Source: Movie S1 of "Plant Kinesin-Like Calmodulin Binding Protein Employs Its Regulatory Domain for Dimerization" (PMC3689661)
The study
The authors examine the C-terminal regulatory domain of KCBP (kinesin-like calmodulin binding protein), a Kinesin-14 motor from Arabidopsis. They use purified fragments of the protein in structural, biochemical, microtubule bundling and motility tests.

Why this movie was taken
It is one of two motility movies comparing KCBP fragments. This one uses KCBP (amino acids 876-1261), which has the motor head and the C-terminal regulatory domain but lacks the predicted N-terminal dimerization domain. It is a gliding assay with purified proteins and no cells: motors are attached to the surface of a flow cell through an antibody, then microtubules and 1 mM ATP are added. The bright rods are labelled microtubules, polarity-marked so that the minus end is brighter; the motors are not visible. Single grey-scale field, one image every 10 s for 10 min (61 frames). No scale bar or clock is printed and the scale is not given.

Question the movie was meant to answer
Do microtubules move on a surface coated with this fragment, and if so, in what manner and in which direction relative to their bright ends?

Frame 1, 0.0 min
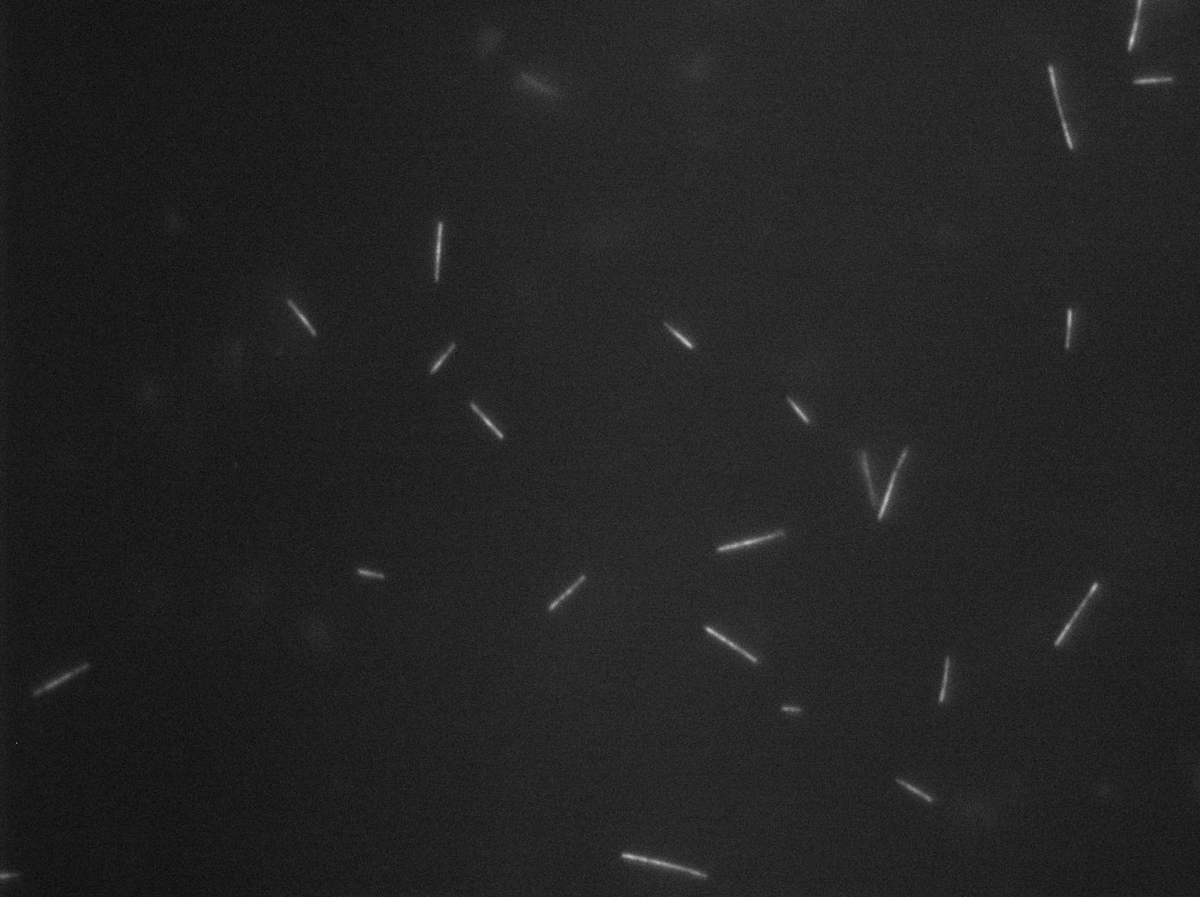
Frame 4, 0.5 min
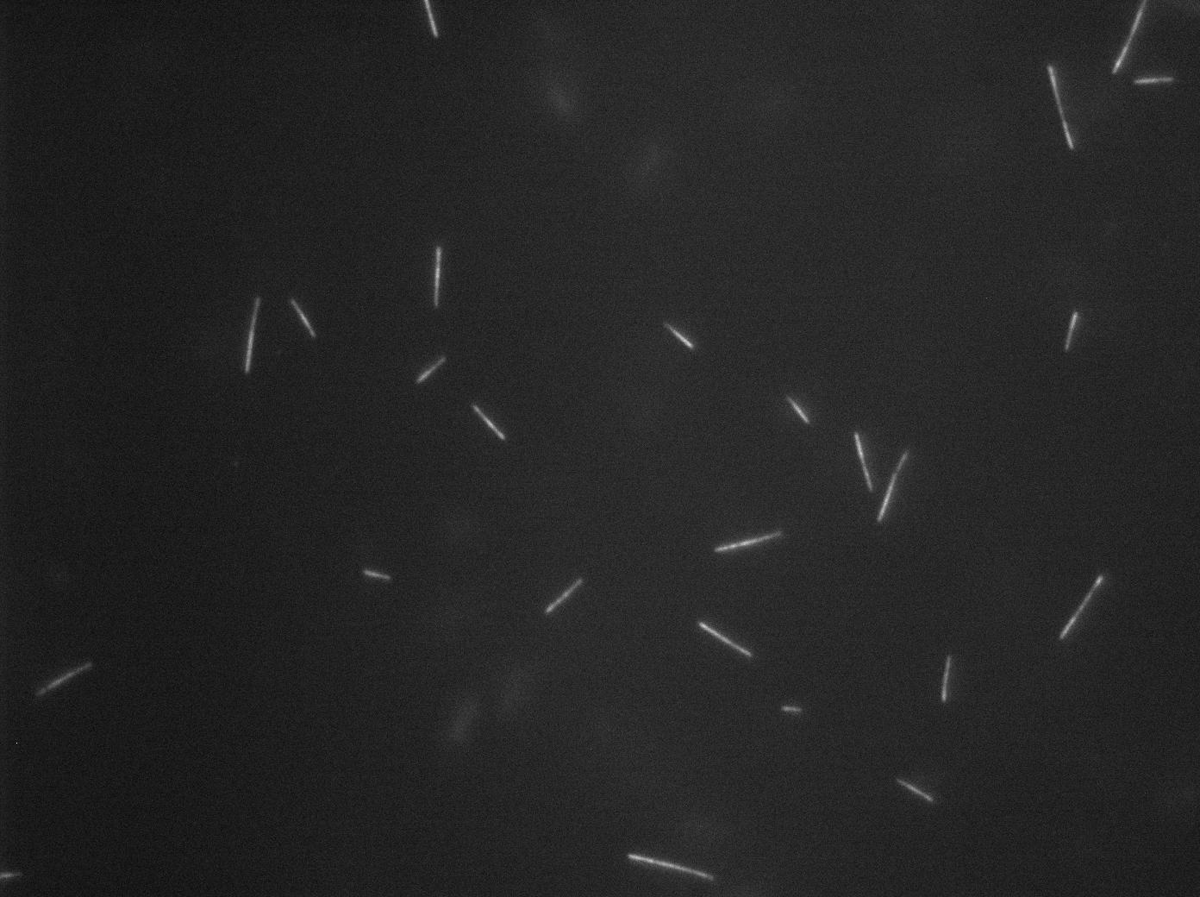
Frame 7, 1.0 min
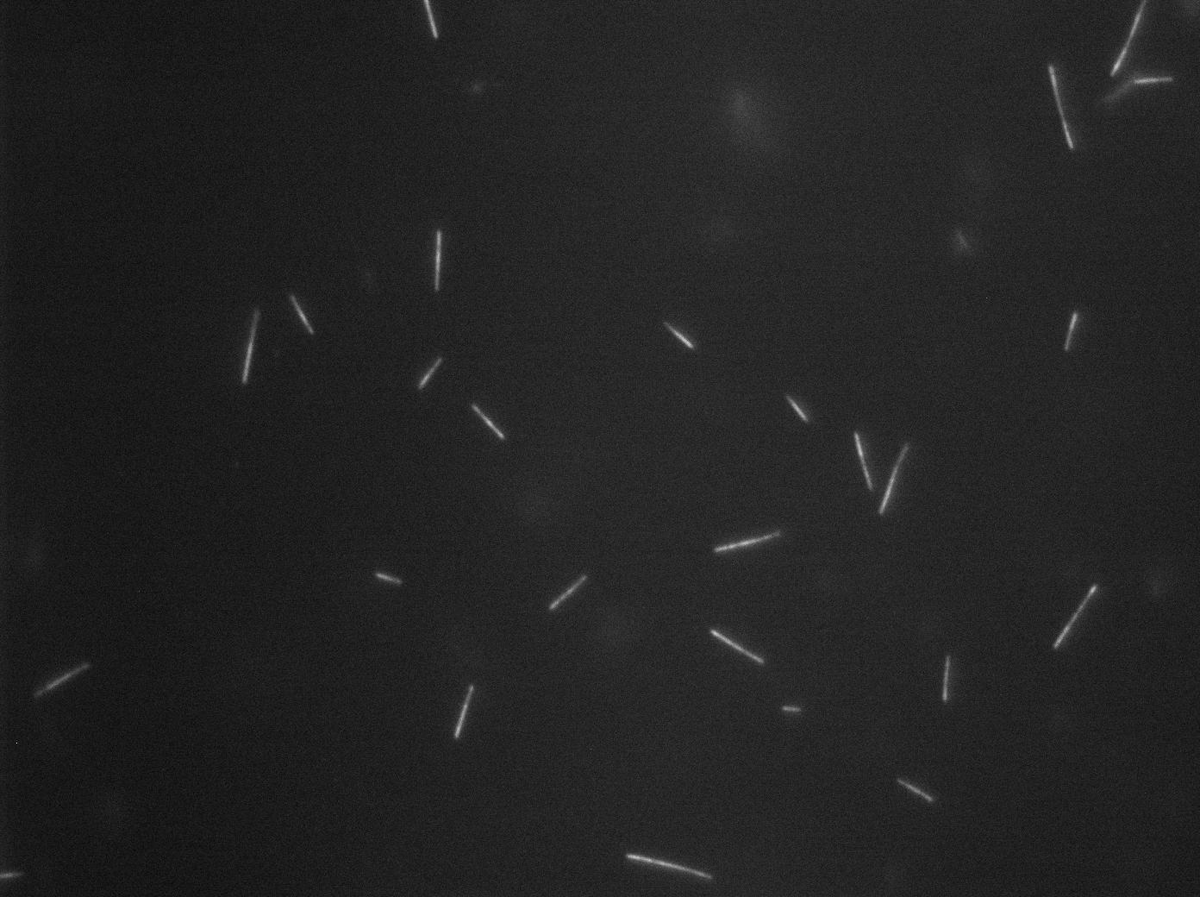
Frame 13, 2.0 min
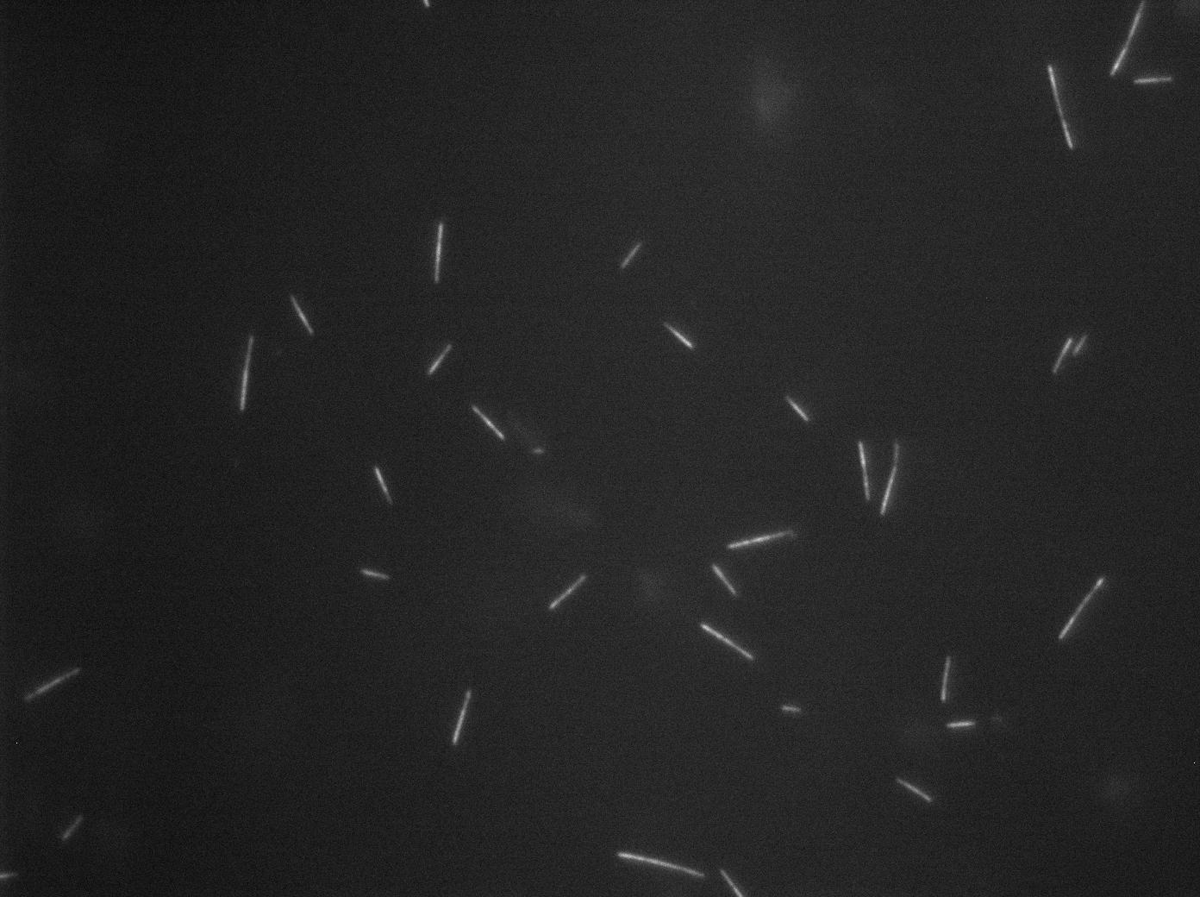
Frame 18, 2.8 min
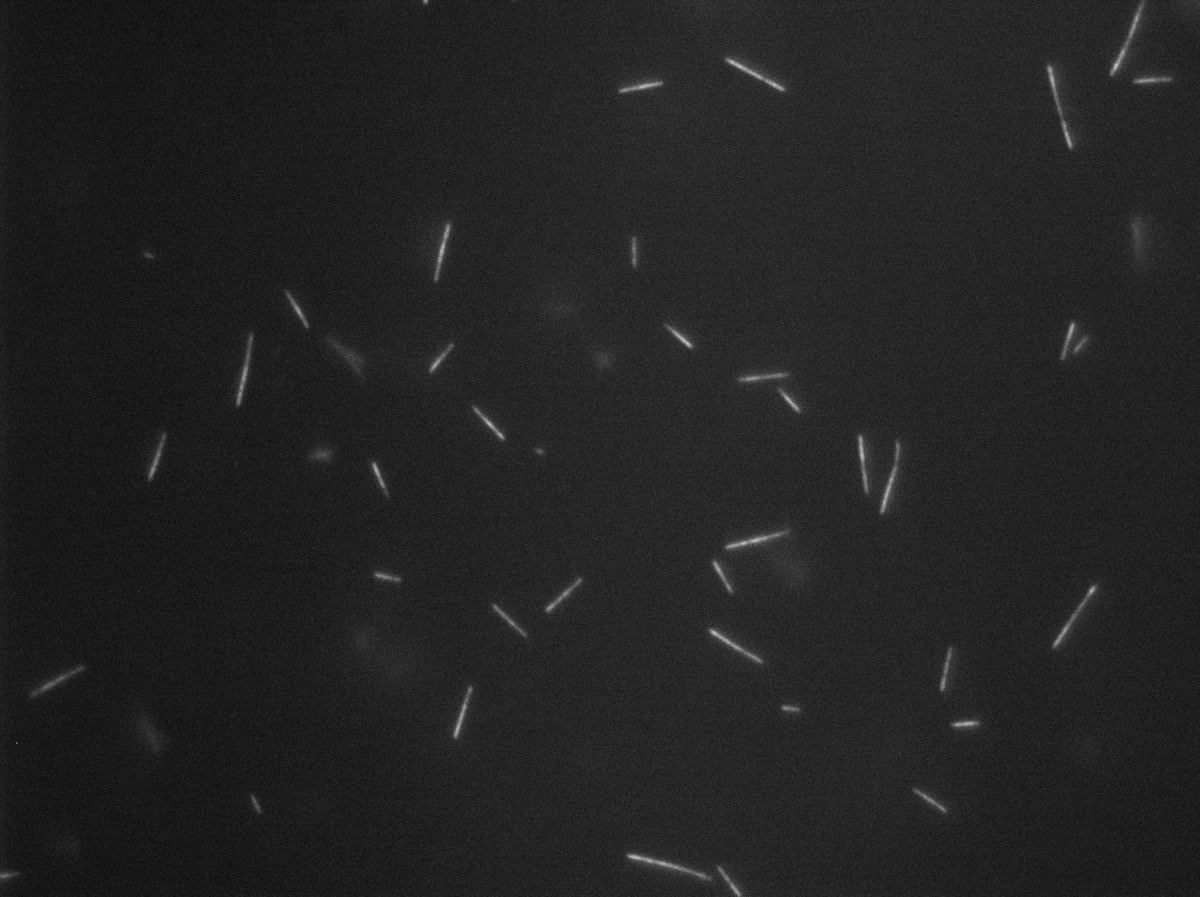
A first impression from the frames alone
Microtubules in ATP slide back and forth along their axes without detaching, with travel that looks confined and has no polarity bias. Filaments slip out, pause and return while staying sharp, for example the below-centre filament (out by 5.8 min, back by 6.7 min). The earlier tracking found larger slips evenly split, 215 toward and 225 away from the brighter end. It also found displacement growing much less than free diffusion predicts. N-terminally anchored single-headed fragments of other Kinesin-14s can glide microtubules, so lack of the dimerization domain need not explain this alone. Inference: the heads spend most of their time in a weak diffusive state, or the antibody grips the fragment so that its stroke is not passed to the surface, or the regulatory domain uncouples hydrolysis from stroke. A few firmer attachments would act as elastic limits.

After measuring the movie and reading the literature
Directionless microtubules stay confined, often swivelling about points
On this kinesin-14 fragment most tracked microtubules jiggle lengthwise with no preferred direction, as the authors said, but their travel is confined, about half of the swivelling ones turn about a fixed spot, and a few do come off the glass.

Two limits come first. The movie has one nucleotide condition and one image per 10 s, so the cause of the motion cannot be tested. And 'without detaching' fails as a general statement: 6 filaments vanish from their places during the movie, two as an out-of-focus blur. The 13 early mobile filaments all stayed, but they had already survived attachment when filming began.

The rest of the observation holds. Microtubules on KCBP(876-1261) move along their own axes by about 6 px per 10 s and sideways by about a tenth of that, far above the 0.1-0.3 px jitter of an immobile one. Travel is confined: across 29 mobile filaments mean squared displacement grows with exponent about 0.3, and steps tend to reverse in 26 of 29; 19 of 29 are individually significant for a restoring tendency. There is no polarity bias, 239 against 240 steps over 5 px. The same tracker finds 14 of 14 polar filaments in Movie S2 moving dim end first, so it detects direction where it exists.

The authors already report back-and-forth movement without net bias. What remains is how the motion is limited. In 11 of 23 swivelling filaments a fixed point on the glass explains the turning better than rotation about the filament's own centre; in 5 of 23 it explains it worse. I had read the confinement as a box set by the filament ends. A direct comparison in 14 filaments went against this: neither a full-length box nor a spring reproduces the pooled profile, and filament by filament a spring-like pull is preferred in 8 and an edge-like one in 1. The first reader's elastic limits therefore stay open, and several attachments per filament are likely (inference).

Thermal sliding and random active stepping cannot be separated. The authors' several steps one way before reversing finds no support at 10 s, where same-sign pairs are 33%, but could hold at shorter times.

The Methods raise a separate caution: 876-1261 is listed as tag-free, while motors were attached by an anti-His antibody; the directional fragment did carry a His tag. Unless a tagged version went unmentioned, the two movies differ in anchoring as well as in dimerization, which weakens any account of why this fragment lacks direction.

Undirected movement of impaired kinesin-14s is known from truncated Cik1-Kar3 and tail-less KlpA molecules. Decisive tests: ADP, AMPPNP and no-motor surfaces, a tagged fragment, and frames every 0.1 s.

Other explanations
1. Spring-like limits from extra or firmer attachments (the first reader's idea), about 25%. FOR: linear pull preferred in 8 of 14; long filaments explore only about 10-20% of full-box variance; pinning in #6 and #1. AGAINST: pooled profile not spring-like; excursions of tens of px look too long for a protein tether (inference, scale not given).
2. Random active stepping both ways (authors), about 20%. FOR: 1 mM ATP. AGAINST: no sign persistence at 10 s; shorter runs are invisible.
Causes that could underlie any of these:
3. Difference in surface anchoring. Cannot tell. Methods call 876-1261 tag-free, yet motors were attached by anti-His antibody; 820-1225 carried His6-Trx. An unreported tagged version or a text error is possible. The first reader's antibody-grip idea has no documented support.
4. Hidden minus-end drift balanced by confinement, 10%. FOR, weak: post-landing shift away from the bright end after 10 steps, -7.1 +/- 2.7 px, n=14, p=0.049, one of several tests. AGAINST: pivots not displaced toward the bright end, 0.02 +/- 0.10 half-lengths, n=17.
5. Drift, focus or tracking artefact, under 2%.

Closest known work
PMC3689661 (opened), nearest of all: the same movie, reporting undirected back-and-forth. Left as new: the measured confinement and the pivots in 11 of 23 rotating filaments.
PMC4338441 (opened; Kar3): truncated Cik1-Kar3 makes gliding microtubules 'frequently switch direction' with little net transport; a complex lacking the Cik1 head diffuses with exponent 1.01 in ATP. Same: direction lost in a defective kinesin-14. Differs: that diffusion is of single motors and unconstrained; no pivot test in the passages read.
PMC5216134 (opened; KlpA): tail-less molecules diffuse on single microtubules, yet surface-held ones glide microtubules with direction.
PMC5992172 (opened; Ncd): slippery tail anchorage lowers velocity and force, but net sliding remains.
PMC5852081 (opened; OsKCH2): anti-His gliding assay, directional.
PMC2662305 (Pkl1): could not be opened; a lead only.

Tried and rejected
(a) 'A box set by filament length, not a spring': withdrawn after a check. (b) 'Held at the ends without escaping': free diffusion at the measured step size would keep about 1 of 13 early filaments (about 5 at half that step) and 13 were kept, but these were selected survivors and 6 other filaments vanished; withdrawn as a general claim. (c) Median-displacement drift correction wandered by over 6 px; replaced by a fit to perpendicular displacements. (d) Step size does not depend on length (rho -0.03) and is steady through the movie (rms 5.9-6.4 px). (e) Pivots fit badly in #33, #36, #40, #58, #59. The 14-filament profile used filaments chosen for good pivots and was designed after seeing the data. (f) No diffusion constant is quoted because scale is not given.

